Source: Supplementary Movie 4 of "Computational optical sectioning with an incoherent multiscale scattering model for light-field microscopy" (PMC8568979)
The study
Light-field microscopy records a whole volume in one snapshot through a microlens array, and the 3D image is then computed. The authors developed a computational model for this step, called QLFM (quantitative light-field microscopy), that takes account of out-of-focus fluorescence, scattered light and lens aberrations, and tested it in several living specimens.

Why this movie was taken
It is the mouse brain test. The cortex of an awake, head-fixed mouse was imaged through a cranial window with a 20×/0.5 NA objective. Neurons carry the calcium sensor GCaMP6s (brighter when calcium rises), delivered by AAV9-hSyn virus. Left: 3D rendering with a traditional reconstruction ("Traditional LFM [29]"). Right: QLFM. Colour from black through red to yellow-white gives photon number, on different scales (0-572 left, 0-401 right). The objective was focused about 250 µm deep. The box outlines the volume; the viewing angle differs between first and last frames. The printed clock runs from 0 to 80 s, played at 4× speed. Scale bar 200 µm.

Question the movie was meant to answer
How do neuronal calcium signals in the mouse cortex appear over time in 3D with each of the two reconstruction methods?

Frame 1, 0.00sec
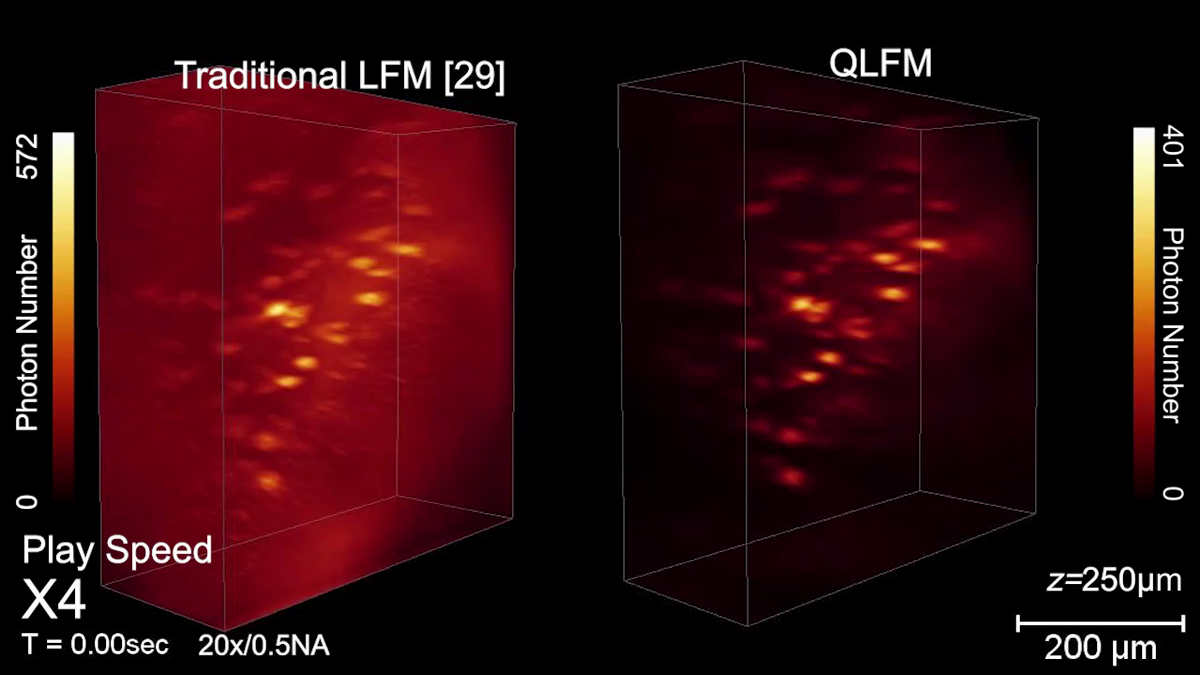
The cells here are neurons in the cortex of an awake mouse, probably mostly in layer 2/3 given the focus about 250 µm deep. The hSyn promoter drives GCaMP6s in neurons, excitatory and inhibitory alike. When a neuron fires, voltage-gated channels let calcium into its soma and dendrites; calcium binds the sensor's calmodulin domain and the sensor brightens, then dims over a second or more as pumps and exchangers clear the calcium. From other work, GCaMP6s is slow enough to merge closely spaced spikes, so brightness reports recent firing rather than single action potentials. The movie will follow which neurons brighten, when, and whether together, and whether QLFM separates their signals from surrounding fluorescence better.

At the start, a sparse set of neurons stands out as compact, roughly soma-sized spots scattered through the volume, several much brighter than their neighbours. The brightest may have fired recently, but one frame cannot separate that from high resting calcium or strong sensor expression. Most spots match between the reconstructions, supporting real cells. The haze filling the traditional volume probably mixes neuropil and out-of-focus or scattered fluorescence; since QLFM largely removes it, it should not be read as widespread activity.

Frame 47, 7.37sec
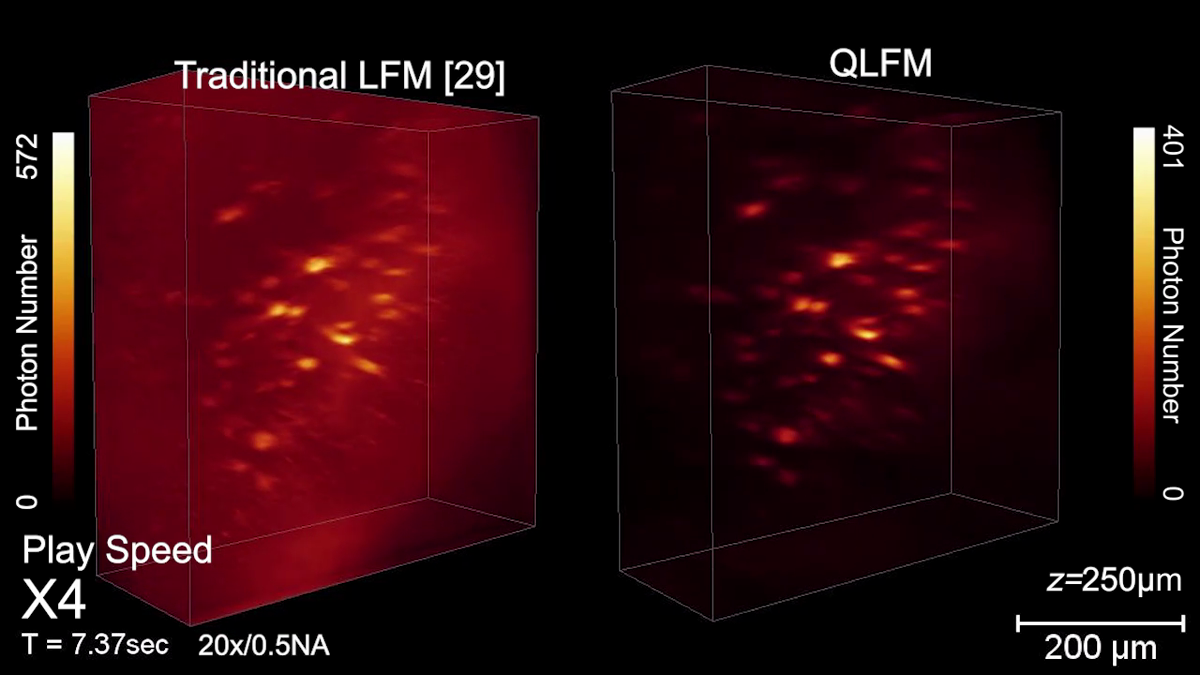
A few neurons become active at different moments, with no sign of the whole population firing together. A neuron near the centre of the group brightens sharply at about 1.9 s and becomes the brightest cell, and a far-edge neuron jumps within about 0.3 s of it, so onsets are not strictly one at a time. The central cell then dims smoothly, losing about half its added brightness in six to seven seconds, with no second rise. In awake mouse cortex, AAV-delivered GCaMP6s averaged a half-decay of 1.8 s, with wide variation (PMC4177405). Either its firing tapered gradually, or slow clearance and calcium buffering by strongly expressed sensor stretch out the fall; the movie cannot separate these. Two others nearby, one on either side of it, light up only in the last second or so. Meanwhile several neurons that were bright at the start, including some toward the far edge, fade, which suggests that their initial brightness was at least partly recent activity and not just strong sensor expression.

The two side-by-side neurons that were bright at the start remain so; one of them dims and rises again at about 5.1 s, so repeated firing explains at least its share. Both reconstructions show these main changes in matching cells, which argues for real calcium signals; the rotating view accounts for the cells' apparent shifts.

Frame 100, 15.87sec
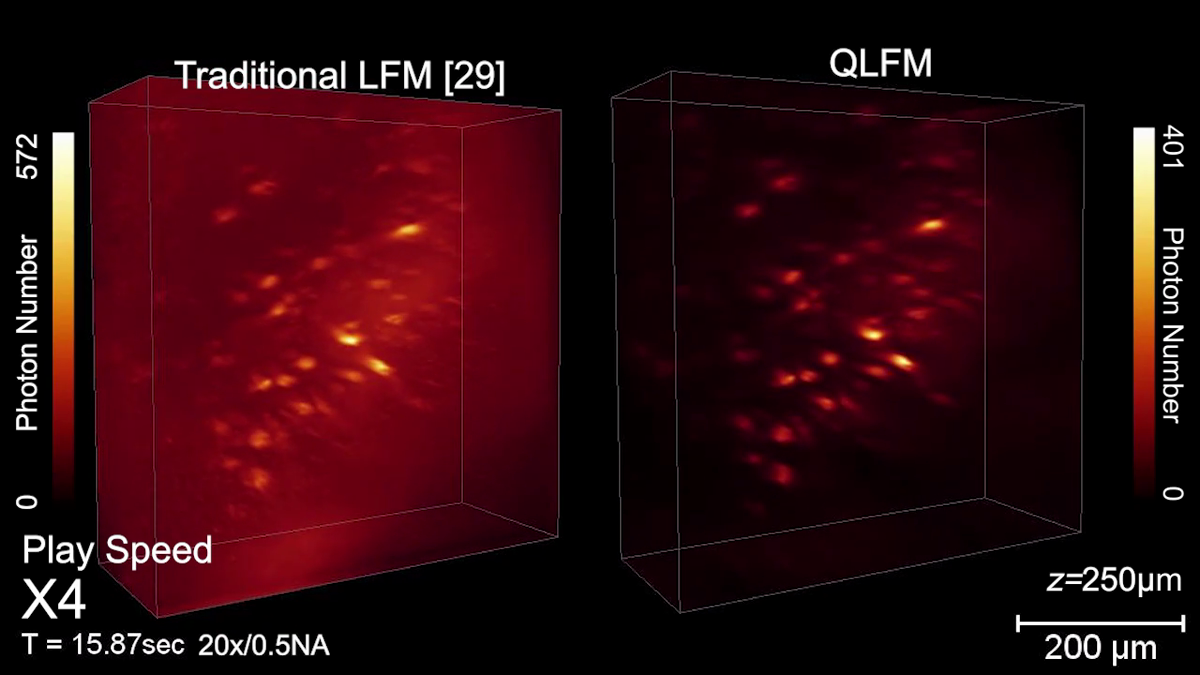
Activity keeps passing between individual neurons. The central cell, still dimming from its first rise, brightens sharply between 13.0 and 14.4 s: a second calcium rise, probably from a new burst that loaded calcium faster than pumps and exchangers could clear it. Another neuron to one side starts within about 0.3 s of it. The cell that had lit up on one side of the central neuron decays over several seconds, while the one on the other side fires in separate bouts: it rises again at about 10 s, fades, and jumps to its brightest yet at 15.9 s.

Two closely placed neurons peak within about a second of each other near 11 s and then dim. They may share input, but one coincidence cannot show a connection. A neuron toward the far edge becomes bright by 14.4 s, showing that this region was not simply silent.

The two side-by-side neurons stay next to each other as the view turns, roughly 10-20 µm apart, so they are true neighbours. They dim at different rates, and a third cell lights up just beside them by about 9 s, so adjacent cell bodies carry separate calcium signals. The main changes match in both reconstructions, though QLFM isolates the weaker cells more clearly.

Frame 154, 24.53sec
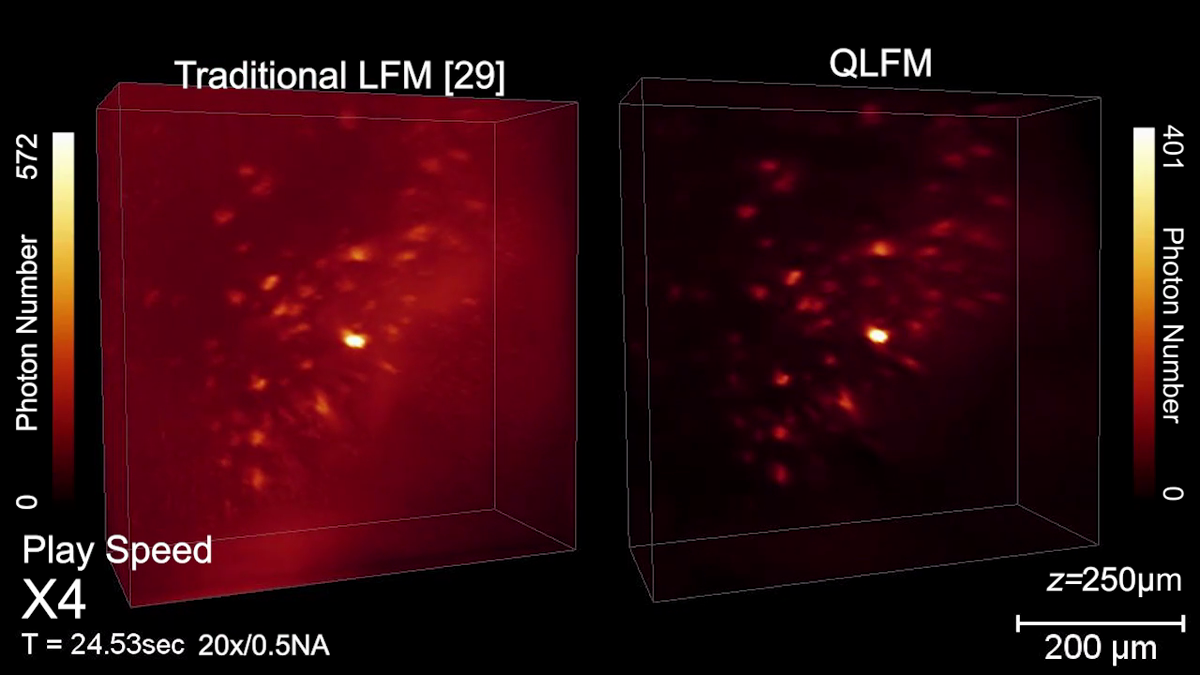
The central neuron holds its calcium high by firing repeatedly while activity in the cells around it rises and falls. It jumps again at about 16 s to the top of the display scale, and its brightest core, after shrinking slightly, widens again near 19 s and near 22 s in both reconstructions. These renewed rises point to successive bursts that keep reloading calcium, not one slow decay, and its earlier dimming argues against simple overexpression. Because the display is saturated, the true size of these rises is hidden.

Two neurons on one side of it brighten about half a second apart by 17.3 s, and another on the opposite side rises between them. The closer one fades within a few seconds, and a cell right beside it becomes bright by 18.8 s. Another neuron peaks near 21.6 s, as does a weaker one elsewhere in the group, and a further cell lights up at 23.1 s. The far-edge neuron and the central cell's other bright neighbour decay, presumably as clearance outpaces calcium entry. This staggered order fits sparse firing by individual cells, but does not show signals passing between them. Both reconstructions show the main changes.

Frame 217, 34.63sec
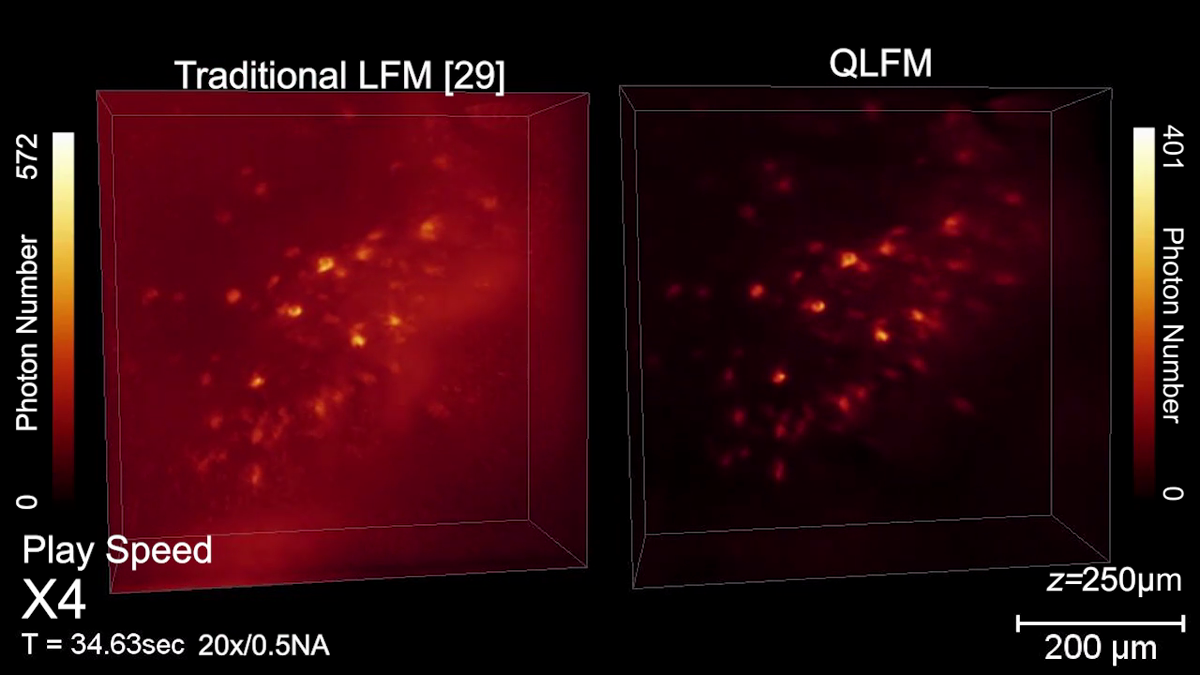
The central neuron finally lets its calcium fall. Its saturated core shrinks from about 24 s, it leaves the top of the scale near 29 s, and by 34.6 s it is no brighter than several other cells. The fall takes about six seconds to halve, much like this cell's first decline, so slow clearance and a slow sensor after the last burst could account for it; firing that tapers off is equally possible.

Activity meanwhile appears in small groups. One neuron toward the far edge brightens at about 27.7 s, several more there are bright together at 29.5 s, and they weaken by 31.3 s. Another far-edge cell rises at about 32.6 s. Between then and 34.6 s, at least five separated neurons brighten at staggered times, including one beside the central cell, while that cell keeps dimming. These opposite changes argue against a global brightness shift. Just before and during these onsets all the cells jump briefly by about 2 µm while the drawn box stays still, so the brain itself moved slightly. The mouse may have moved, and arousal or movement could have recruited this subset, but behaviour is not shown. Both reconstructions show the late group, so the earlier picture of staggered single-cell activity should now include brief partial co-activation.

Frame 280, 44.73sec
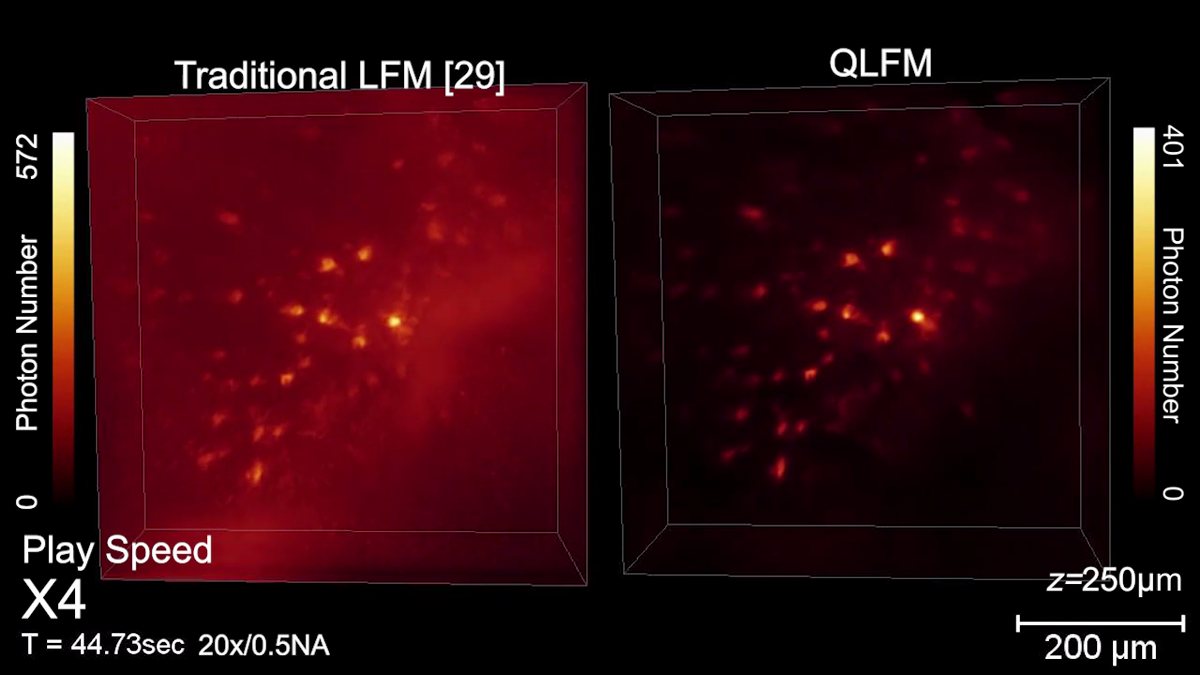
Sustained activity now builds in a different neuron, while the earlier central neuron fires again beside it. In a small cluster, three neurons less than about 100 µm apart become active: one rises at about 35.7 s, then two more rise together at about 36.5 s. One of these two is the central neuron, in a new bout after its long decline; the other is the cell beside it that had begun to brighten late in the last interval, and a further step near 38.2 s makes it the brightest of all. The first fades within a few seconds and the central neuron dims by 43 s, but the third stays bright to 44.7 s, so it is probably still firing. The near-simultaneous rise of the central neuron and its neighbour, about 45 µm apart, could reflect shared input, though the neighbour was not recruited in the central cell's earlier bouts.

Outside this cluster, two separated neurons brighten again within about 0.2 s of each other near 41.6 s; a third, side by side with one of them, joins about a second later. This is another brief partial co-activation. Two more rise between 43 and 44.7 s, while the far-edge cells have faded. Both reconstructions show these main changes, with weak cells clearer in QLFM.

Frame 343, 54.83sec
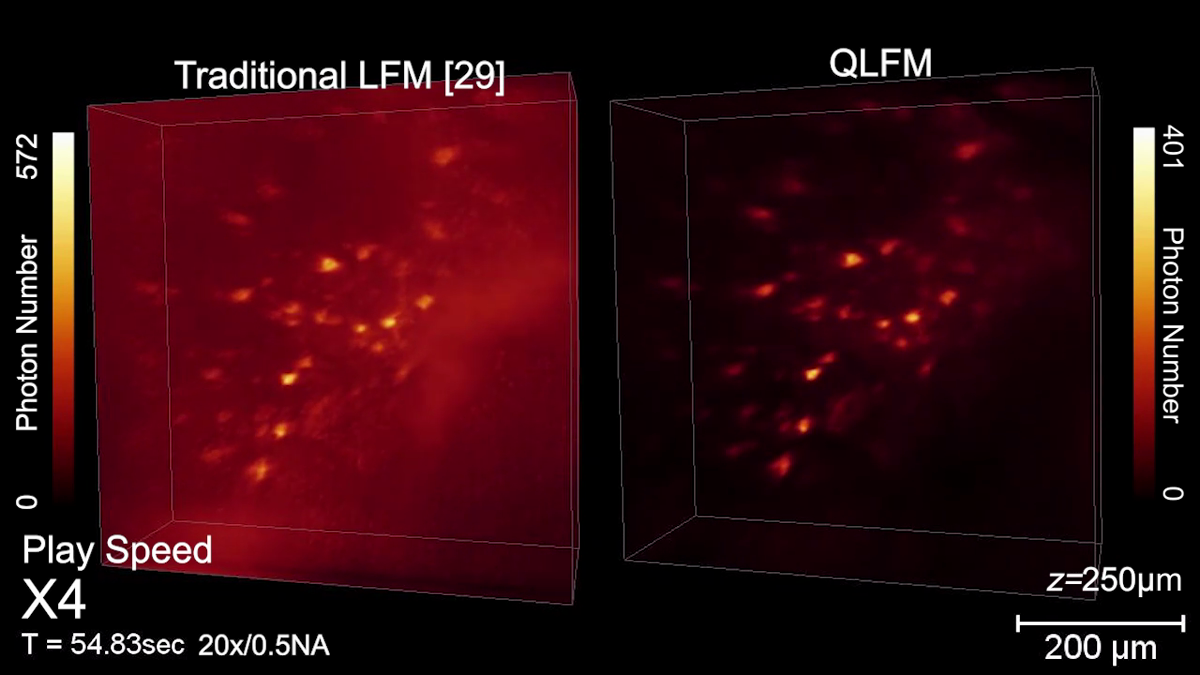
Local co-activation appears again, then gives way to scattered activity. Two neurons within about 50 µm of the sustained one brighten about half a second apart, at roughly 45.7 and 46.3 s, and all three stay bright until about 49.7 s. They are separate from the central neuron, which stays dim although one of them lies only about 20 µm from it. The two then lose half their added brightness in four to six seconds, while the sustained cell outlasts them, dimming by about a third. Shared input could start such a group, but each cell's calcium then follows its own course, probably because firing and clearance differ between cells.

Two kinds of calcium response stand out. One neuron is bright at 46.5 s and largely faded by 49.7 s, as expected from a brief burst followed by clearance. Two others rise in sharp steps, one at about 46, 48 and 51.5 s and the other at 50.6 s on top of an already raised level, and remain bright at 54.8 s, consistent with repeated bursts. One of these sits beside a cell that dims meanwhile, so these side-by-side neighbours are not locked together. A separate neuron flashes on at about 51.7 s, and more separated ones rise at 53.2 and 54.4 s. Both reconstructions show these main changes.

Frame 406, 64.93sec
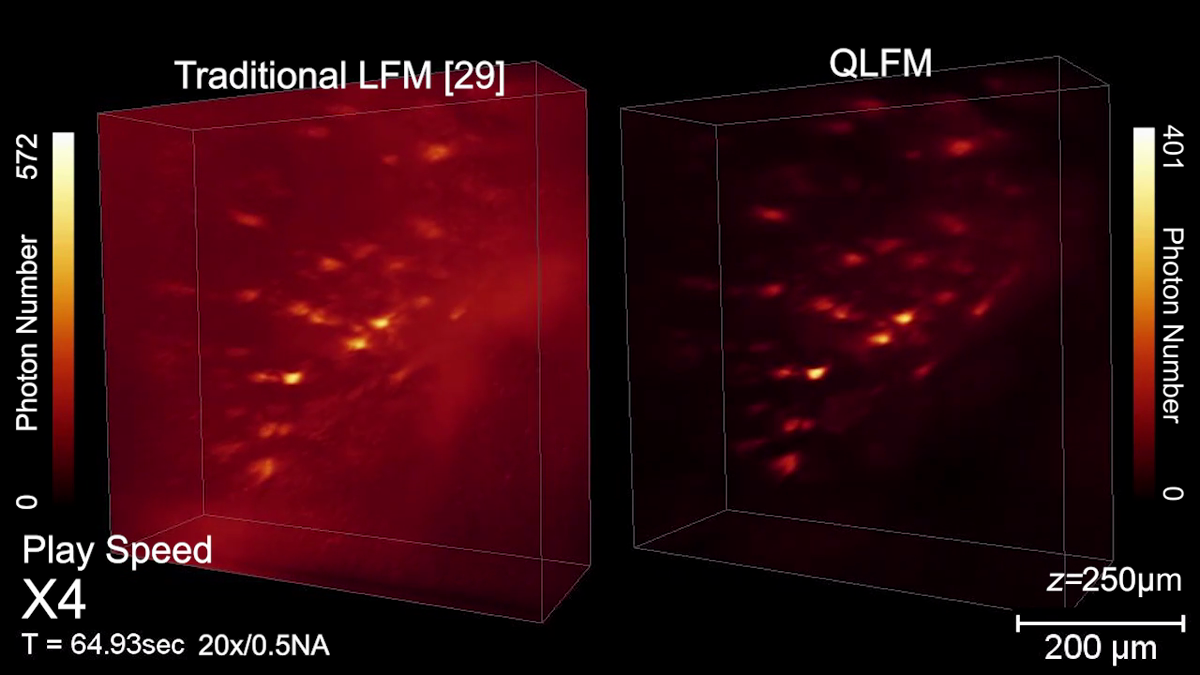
A strong local co-activation now dominates the middle of the group, and the two cells in it are familiar. A neuron nearby fires first, at about 56.9 s, and the original central neuron follows at about 57.3 s, after some twelve seconds of near-silence. Between 59.0 and 59.8 s the long-active cell about 45 µm from it, already fairly bright, jumps, the central neuron rises a second time, and both reach the top of the display scale by about 60 s. The second rises are close enough in time to fit common input, but the central cell's first burst came without its partner. The tissue jerks by about 4 µm at 59.8 s, so movement or arousal may be involved. Both dim from about 61 s, the central neuron faster, yet they remain among the brightest cells at 64.9 s.

The neuron that fired first peaks near 57.5 s and is already weaker at 60.0 s, so its burst was probably briefer. Farther to one side, a neuron that had faded by 56.4 s is bright again at 60.0 s and dim by 63.2 s. Another there stays bright almost throughout, dips slightly at 63.2 s, then rises again as a cell beside it brightens, suggesting repeated firing. A previously bright neuron elsewhere declines over several seconds as the central pair rises. Both reconstructions show these main changes.

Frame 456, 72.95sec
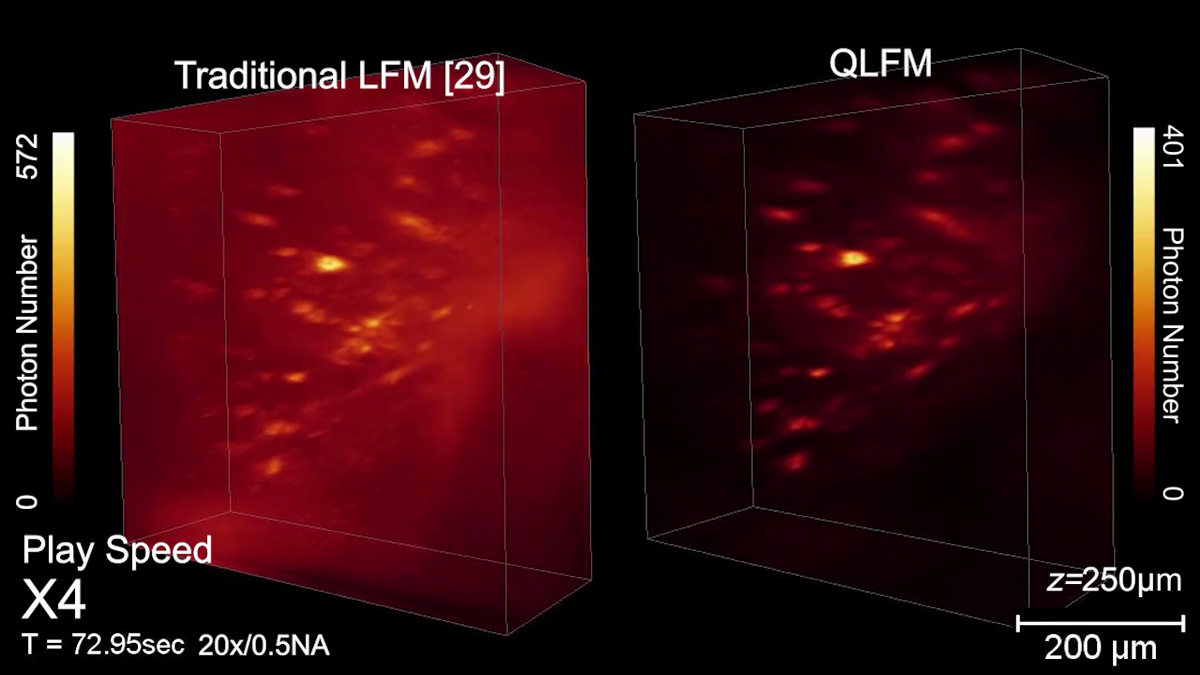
Fast calcium rises and slow falls dominate this interval, and activity moves from the central pair to other neurons. A neuron toward the far edge brightens sharply between 64.9 and 66.2 s, then dims over several seconds and is still visible at 73.0 s. Voltage-gated entry during a burst can load a cell quickly, whereas clearance and slow calcium release from GCaMP6s stretch out the fall.

Two neurons roughly 100 µm apart in projection, along one flank of the group, become bright together by 67.7 s and fade in parallel by about 71.7 s, which could reflect shared input. The central pair keeps dimming, and the persistently bright cell on the other side stays high until about 67.7 s, then declines, probably as its firing finally tapers.

Another neuron, weak at 71.7 s, is by far the brightest at 73.0 s while most others remain moderate, so it was recruited largely alone. Both reconstructions show these changes, supporting cell-specific signals.

